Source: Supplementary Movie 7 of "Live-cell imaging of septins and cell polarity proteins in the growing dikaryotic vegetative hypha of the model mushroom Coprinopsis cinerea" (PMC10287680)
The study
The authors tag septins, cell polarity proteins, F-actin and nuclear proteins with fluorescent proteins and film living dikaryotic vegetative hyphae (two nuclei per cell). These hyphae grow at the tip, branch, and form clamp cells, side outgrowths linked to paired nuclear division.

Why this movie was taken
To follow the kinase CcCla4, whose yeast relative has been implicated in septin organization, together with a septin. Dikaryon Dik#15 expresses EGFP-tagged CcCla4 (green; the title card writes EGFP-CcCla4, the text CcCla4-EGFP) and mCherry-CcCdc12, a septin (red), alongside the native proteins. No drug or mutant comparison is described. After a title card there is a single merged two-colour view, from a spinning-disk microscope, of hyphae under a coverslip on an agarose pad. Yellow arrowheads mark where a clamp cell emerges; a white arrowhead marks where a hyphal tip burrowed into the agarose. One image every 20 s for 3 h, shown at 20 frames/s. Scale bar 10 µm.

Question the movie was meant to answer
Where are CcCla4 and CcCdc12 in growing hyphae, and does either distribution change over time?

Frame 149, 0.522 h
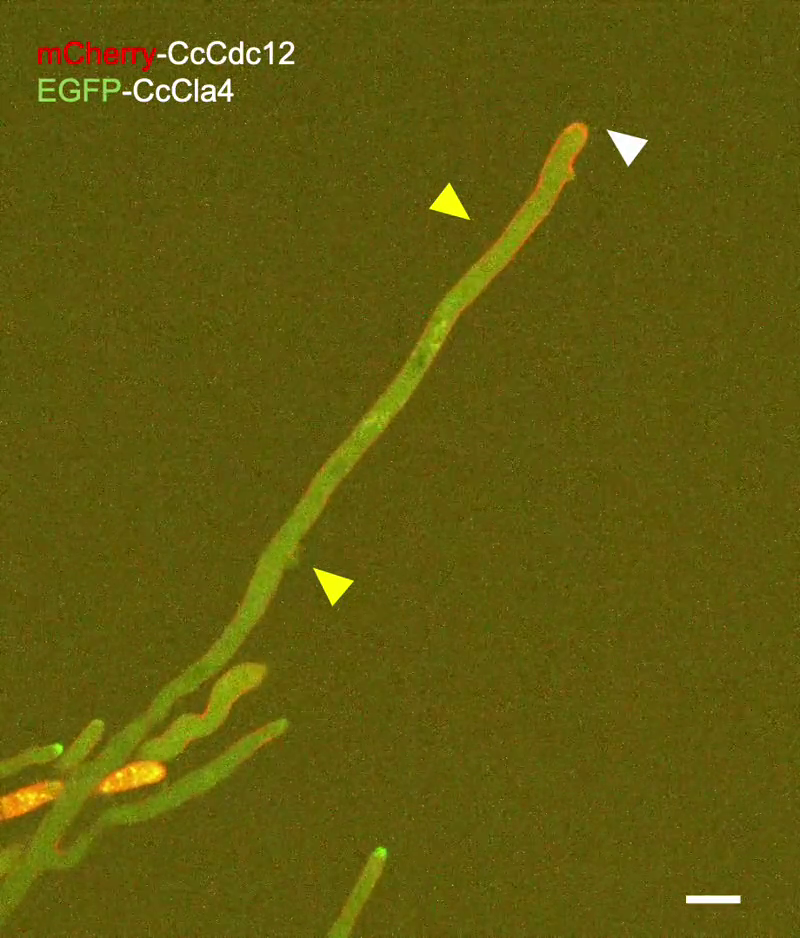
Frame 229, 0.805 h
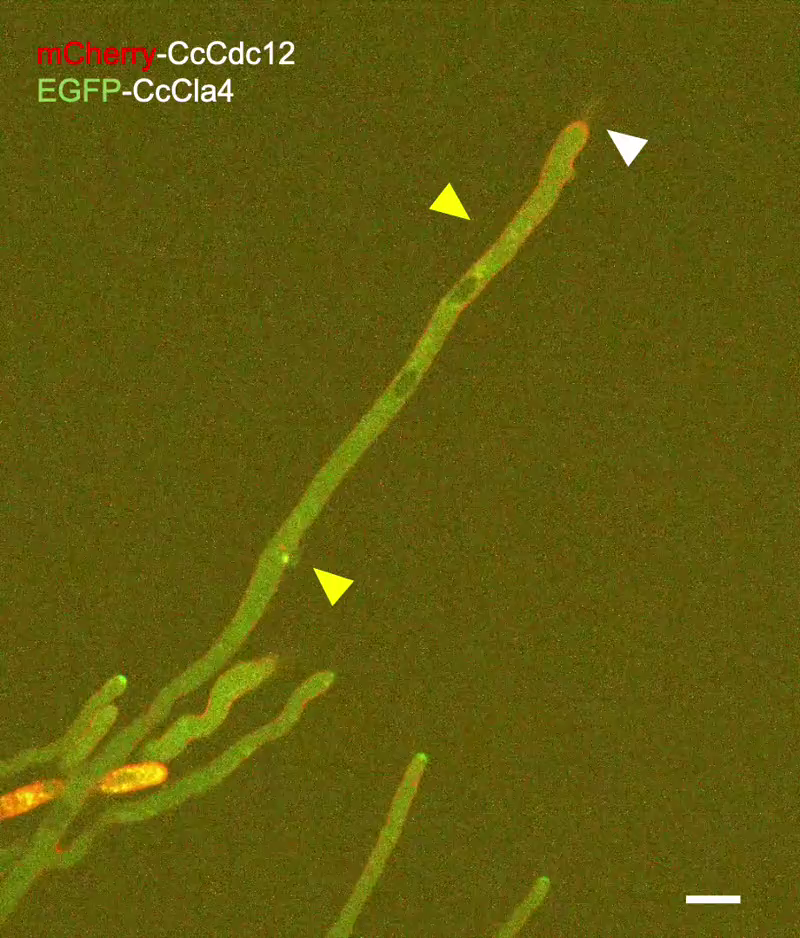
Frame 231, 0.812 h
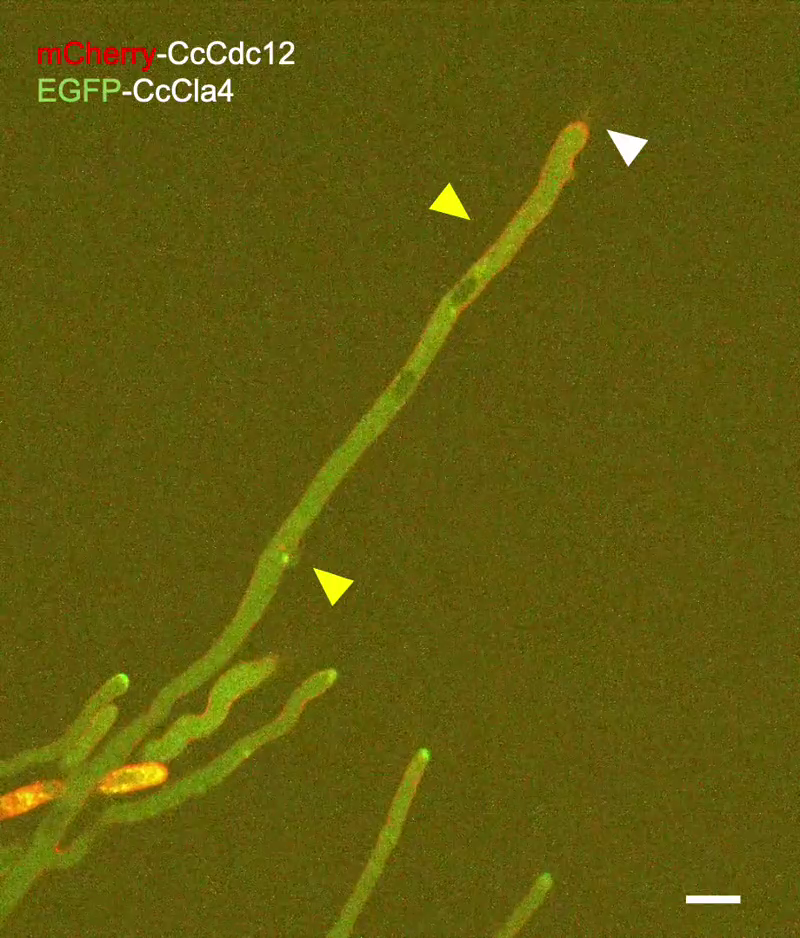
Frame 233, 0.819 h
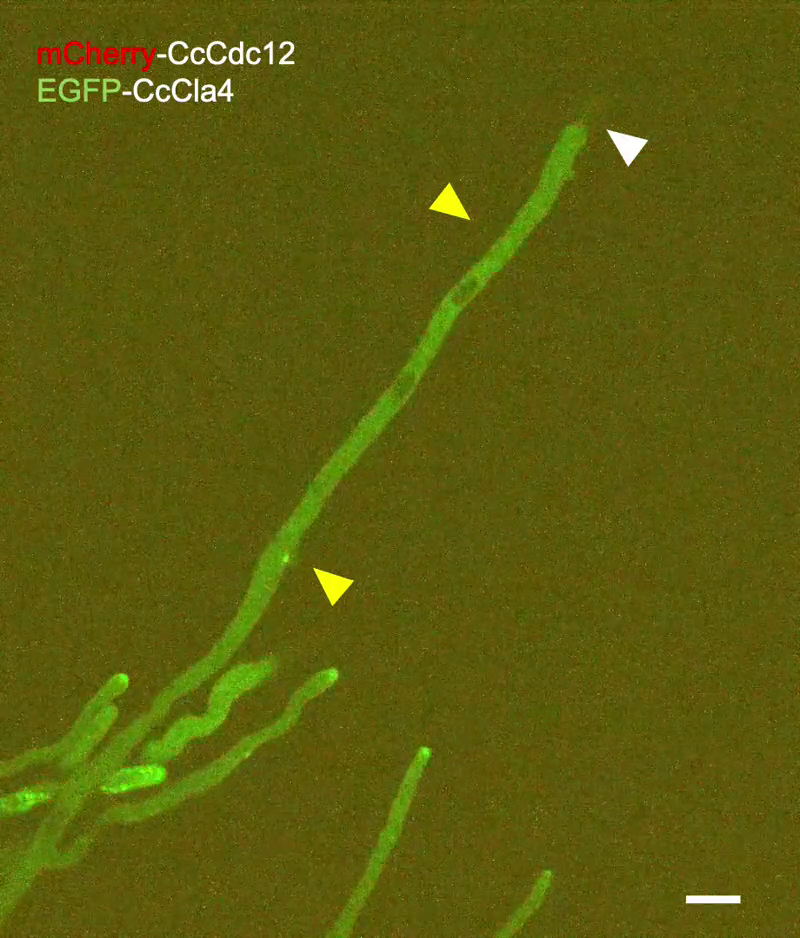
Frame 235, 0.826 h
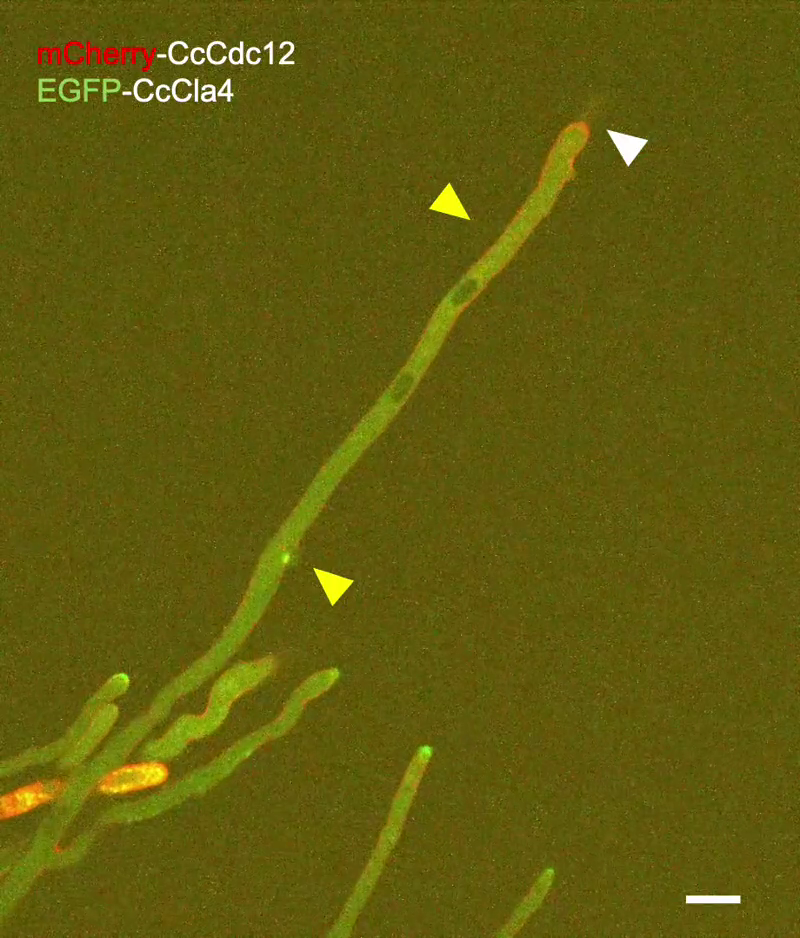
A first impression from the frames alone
CcCla4 returns to the clamp-side closing site after clamp outgrowth has ended, but never visibly to the main septum. Seen: at the first clamp CcCla4 marks outgrowth (0.155-0.45 h), is absent, then forms a focus sharing a septin arm (about 0.65-1.0 h). At the second clamp the outgrowth signal ends at 2.46 h and a focus returns from 2.64 h. The transverse septin ring lacks detectable kinase both times. Inference: the two closing sites of one division are molecularly different, and the later kinase could serve clamp septation, peg formation on the subapical cell or fusion. Yeast Cla4 links to septins at the bud neck, so its absence from the main septal ring is notable.

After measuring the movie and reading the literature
Growth kinase returns at peg, skips septum ring
At two of two clamps (side outgrowths tied to cell division) on one mushroom hypha, a growth kinase leaves after outgrowth and returns where the clamp meets the cell behind, with none detected on the nearby dividing ring, as the authors already reported.

What cannot be tested comes first. The only independent movie suited to a repeat shows no late focus (0 of 1), and no movie opened carries a membrane, wall or fusion marker or an inhibited kinase. The claim is therefore limited to 2 of 2 clamps on one hypha.

When a dikaryotic hypha divides, it builds a septum across the main hypha, another across the clamp, and a peg on the cell behind, to which the clamp tip fuses. The first reader saw CcCla4 return late at the clamp on a septin arm, while the main septal ring stayed free of it.

The observation holds at both clamps. CcCla4 is raised during outgrowth (0.15-0.41 h; 1.74-2.42 h with a dip), falls to control level, and returns at 0.66-1.03 h and 2.64-2.97 h. On the septin arm sharing the focus, green is 61-87 display units above cytoplasm; on the transverse ring, with similar septin brightness, 5-15 units. Split channels agree: +28 to +36 against +3 to +6 at clamp 2, and +1 on the clamp 1 ring before the focus. The small residuals are all positive, and ring-window green rises at clamp 2 as the focus appears, so weak ring kinase remains possible.

The interpretation needs changing. The reader called the site one of two "closing sites" and left open clamp septum, peg or fusion. Brightfield in Movie 13 shows the clamp tip already bent back to the hyphal wall when the focus appears beside and behind the ring. The clamp septum lies at the clamp's anterior side. The rear focus fits the subapical peg. This is inferred from position; peg and fusion membranes are unresolved, and function is untested.

Replication is thin. Movie 13 is the same recording: clamp traces match at r = 0.976 and 0.945 with one common shift. Movie 14 shows a septin ring without visible concentration of kinase on it, but surrounding kinase is still raised from a broad patch that precedes the ring. "Never" therefore applies to concentration on the ring, not to the region.

The source paper reports this. Figure 5a-e shows loss of kinase with a ring present, then return at the peg with CcCdc12. The text ties the return to clamp attachment after contraction begins, states that CcCla4 did not assemble at the septum, and compares Ashbya gossypii. Figure 6 draws it. Papers on Cla4 in Aspergillus and Trichophyton concern septation genetics and tip growth.

Verdict: a real, correctly timed observation that the authors already describe, illustrate and interpret. Only the quantification is added.

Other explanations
1. Clamp septum. For: at the clamp and shares septin. Against: Fig. 4k and Fig. 6f put that septum on the clamp's anterior side, whereas the focus is at the rear contact point. The clamp septum itself was not resolved, so whether it carries kinase is untested. About 0.06.
2. Kinase in the clamp tip or at the fusion site rather than the peg. For: these membranes are unresolved and fusion could overlap in time. Against: signal is at control level for about 0.2 h before returning. About 0.08.
3. Artefact (focus, bleaching, bleed-through). Against: ring septin as red as the focus arm gives little green; both clamps do it; control stretches do not. About 0.01.
4. Weak or out-of-plane kinase on the ring, compatible with the main explanation. For: small positive residuals, and the rise at clamp 2. Against: within cytoplasmic variation, and +1 at clamp 1 before the focus. About 0.2.

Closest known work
PMC10287680 (source, opened): same clamps, sequence, septum statement and peg reading. Left as new: only the side-by-side intensities and run times.
PMC4916205 (Aspergillus fumigatus AspB septin, opened around Cla4): cla4 deletion causes hyperseptation; a genetic link to septation, no clamp or peg, no Cla4 localization in the passages read.
PMC10714743 (Trichophyton rubrum TrCla4, opened by keyword): Cla4 supports hyphal growth and tip actin; no clamp or peg in the passages read. Its reference list names the Ashbya work (Ayad-Durieux 2000, a PAK-like kinase required for septation), which was not found or opened in PMC.
PMC2946335 (Ustilago maydis septins, abstract only): septins in a basidiomycete, not this kinase at clamps.

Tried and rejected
First traces included the drawn arrowhead and were discarded for a check. A check failed for memory and was rerun as a check.
Movie 13 as a replicate: rejected, same recording.
Broad pre-septal kinase at clamp 1 of Movie 7: region 134-148 against remote 137-144; a rise of about 10 units at frames 107-137, up to about 10 above remote later, no distinct patch like Movie 14's (235 against 154). A weak version is not excluded.
Late peg focus in Movie 14: clamp maximum decays 235 to about 125-150 with no second rise beyond a small bump at frame 172 (193). Clamp orientation and blur make this a weak negative.
Kinase on Movie 14's ring: judged by eye only. Clamp-region green is still raised (184-193 against remote 144-151) when the ring is visible at frames 148-172, so that movie shows no concentration on the ring, not an absence of kinase near it.

